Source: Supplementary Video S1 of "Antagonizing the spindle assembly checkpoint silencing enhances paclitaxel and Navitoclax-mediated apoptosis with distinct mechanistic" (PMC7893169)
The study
The authors use siRNA to deplete p31comet, a Mad2-binding protein that helps silence the spindle assembly checkpoint, in NCI-H460 human non-small cell lung cancer cells. They combine this with the drugs paclitaxel (10 nM) or Navitoclax (3.5 µM) and follow single cells by live imaging, scoring mitosis and cell fate by changes in cell shape.

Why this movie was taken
It is the reference condition, cells transfected with a negative control siRNA and given no drug, for comparison with the treated cells in the other videos. Single panel, differential interference contrast (DIC, grey, no fluorescent marker), 63× objective, 37 °C. Images were taken every 10 min; the movie has 4 frames, with a printed clock running from 00:00 to 00:30 (read as hours:minutes from the stated interval). In the study's tracking, time zero is mitotic entry, judged by cell rounding. No scale bar is visible in the two frames checked.

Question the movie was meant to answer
What does a control cell do after entering mitosis, and over what time?

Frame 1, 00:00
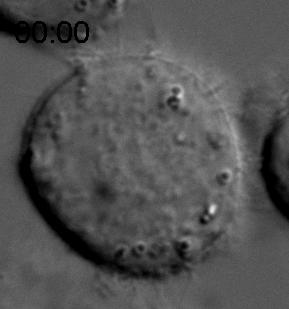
This NCI-H460 lung cancer cell has rounded up and is in early mitosis, before any sign of division. It forms a smooth, nearly circular body with fine fibres reaching outward from its rim, probably retraction fibres that keep it tethered as its adhesions are dismantled. In other animal cells, CDK1–cyclin B drives this rounding by stiffening the actomyosin cortex and raising internal pressure, which makes room for the spindle.

Inside, no nuclear outline is distinct, which fits envelope breakdown but does not prove it. Refractile granules, probably vesicles or lipid droplets, lie mostly toward the periphery, leaving a finely textured centre where a spindle could be assembling. DIC does not resolve chromosomes here, and the small dark spot off-centre could be a nucleolar remnant or something out of focus, so I can't separate prometaphase from metaphase.

What happens next normally depends on the spindle assembly checkpoint. Unattached kinetochores convert Mad2 to its closed form, which holds back APC/C; once all are attached, p31comet helps dismantle the Mad2-containing inhibitor, and cyclin B and securin are destroyed. Control siRNA should leave p31comet intact, so this undrugged cell tests how quickly the checkpoint is satisfied and whether division follows.

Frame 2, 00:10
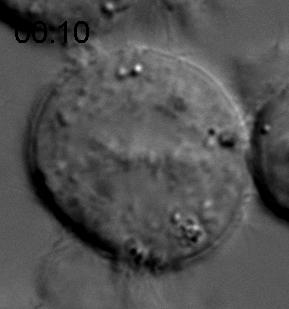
The cell has probably gathered its chromosomes at the spindle equator. A band with an uneven, shadowed edge now crosses the middle of the cell, where there was only diffuse texture ten minutes ago. Refractile granules have been rearranged, but the centre remains largely free of them, as expected if spindle microtubules occupy it. Kinetochore–microtubule attachment and motor forces would produce such alignment.

Metaphase is my preferred reading, but the smoother strip beside the band could instead be the gap between chromatids just starting to separate; without a DNA marker I can't exclude very early anaphase. The cell is still round, with no polar elongation or furrow, so cytokinesis has not visibly begun. Alignment would bring checkpoint silencing close, though Mad2 and p31comet activity are not visible here.

The small dark spot stays in almost exactly the same place while the granules rearrange, making a nucleolar remnant less likely than something fixed in the optical path.

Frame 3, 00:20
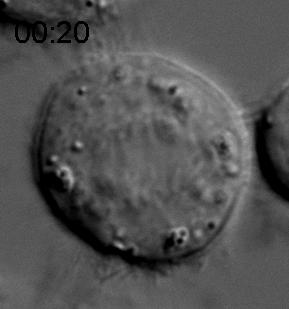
The cell has probably entered anaphase. The single band across its middle is gone, replaced by a broad zone with faint streaks running across the former plate, and the texture where the band lay is now the smoothest in the cell. Weak, ragged edges border this zone on both sides, a little over a quarter of the cell's diameter apart, which would fit two chromatid sets pulled apart, with spindle midzone microtubules between them. DIC cannot confirm this: the stationary spot adds to one of the edges, and a plate that tilted or left the focal plane could also vanish, so metaphase remains possible.

If this is anaphase, the checkpoint was satisfied within 20 minutes of the first view of the round cell; the rounding itself was not filmed. APC/C would then have triggered securin destruction, freeing separase to cut cohesin, while cyclin B loss lowered CDK1 activity.

The cortex has not followed yet: the cell is still nearly circular, without polar elongation or a furrow, and its retraction fibres persist. Elsewhere, RhoA drives furrowing only after midzone signals reach the equator, so a short lag is expected. Granules have changed places but lie no closer to the rim than before, as they would if the spindle were still keeping them out of the centre.

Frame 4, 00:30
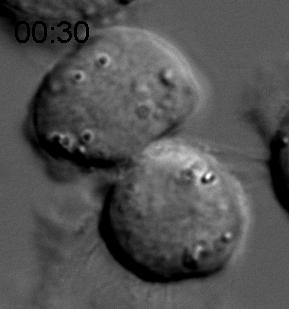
The cell has divided: within ten minutes an equatorial furrow has cut the round mother into two daughters of roughly similar size, still touching at a narrow waist. The daughters lie on either side of the former band and the waist falls almost on its line, which strengthens its reading as a metaphase plate. Their axis is tilted about 35° from the band's perpendicular, so either the spindle turned or the daughters shifted as the furrow closed. The fall in CDK1 activity probably let midzone centralspindlin and Ect2 activate RhoA, whose actomyosin ring would then have pinched the cortex inward.

Granules have been shared between both daughters. Chromosome segregation and nuclear reassembly can't be judged in DIC, nor can abscission; daughters usually stay linked by a midbody bridge well after furrowing. Neither daughter has respread: one is round and the other oval, with about a tenth more projected area. A small, smooth bulge on the oval daughter's furrow-facing side, well away from the waist, could be a bleb, common when cortical tension is uneven.

This undrugged control cell therefore went from an already round mother to cleavage within 30 minutes, without prolonged arrest or visible death, as expected when the checkpoint is promptly satisfied and silenced. The daughters' later fate is not shown.

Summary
In mitosis, the spindle assembly checkpoint holds back APC/C until kinetochores are attached. Cyclin B and securin are then destroyed, and chromatid separation and cleavage follow. This control NCI-H460 cell showed the visible outcome of that sequence. At 00:00 it was already round and tethered by probable retraction fibres. At 00:10 a band crossed its middle, most likely the metaphase plate. By 00:20 the band was gone and a smooth, streaked zone with ragged edges on both sides lay in its place. This is probably anaphase with a spindle midzone, although a tilted or out-of-focus plate is possible. The cortex was still round, so furrowing had not visibly begun. By 00:30 the cell had cleaved, leaving two daughters in contact at a narrow waist. They lie on opposite sides of the former band, with the waist almost on its line, supporting its reading as a plate. The brief passage fits prompt checkpoint silencing, but Mad2, p31comet and APC/C activity were not seen.

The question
Once round, this control cell divides into two daughters within 30 minutes, without prolonged arrest or visible death. The movie answers this clearly for cleavage: 00:00 shows the rounded mother, 00:20 a cell with no furrow, and 00:30 two daughters. Chromosome timing is answered only partly, because 00:10 and 00:20 suggest metaphase and anaphase without a DNA marker. The time from entry is less certain. The cell is already fully round at 00:00, whereas clips of treated cells from the same study start with a spread or oval cell that rounds over several frames. The movie therefore shows at least 20 minutes in the round state before furrowing; 20–40 minutes holds only if rounding finished within the interval before 00:00. Other work with this cell line, also using DIC every 10 minutes, found 40.0 ± 23.0 minutes from rounding to separation in 58 untreated cells (PMC6274318), so this cell is unremarkable. It is one cell, and abscission, respreading and daughter fate are not shown.

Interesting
First, the daughters' axis is tilted about 35° from the perpendicular to the 00:10 band. The spindle may have turned in anaphase, or the daughters may have shifted as the furrow closed. Fibres do not mark both ends of this axis clearly: at 00:20 they are strongest toward two neighbouring cells and near one end of the plate's perpendicular. Adhesion and retraction fibres can orient spindles in HeLa cells (PMC4910015), though cell-intrinsic cortical patterning may suffice (PMC7521479). My confidence in any link here is low; labelled microtubules imaged every minute, with adhesive micropatterns or LGN depletion, would test it.

Second, granules stay near the rim from 00:00 to 00:20, at a median of about 0.8 of the cell radius, while changing places, and both daughters contain some at 00:30. Exclusion by the spindle could hold them there and partition them passively. Their outer position is clear, but the cause and their identity are uncertain. Lysosome and lipid-droplet dyes, tracked in 3D with and without actin or dynein inhibition, could separate passive from active sorting.

Third, one daughter is oval, looks about a tenth larger in projected area and has a small bulge on its furrow-facing side. This could reflect uneven cortical tension and blebbing, or simply tilt, focus or something lying beneath the cell. My confidence is low; volume imaging with membrane and myosin II reporters at intervals of seconds would distinguish these.

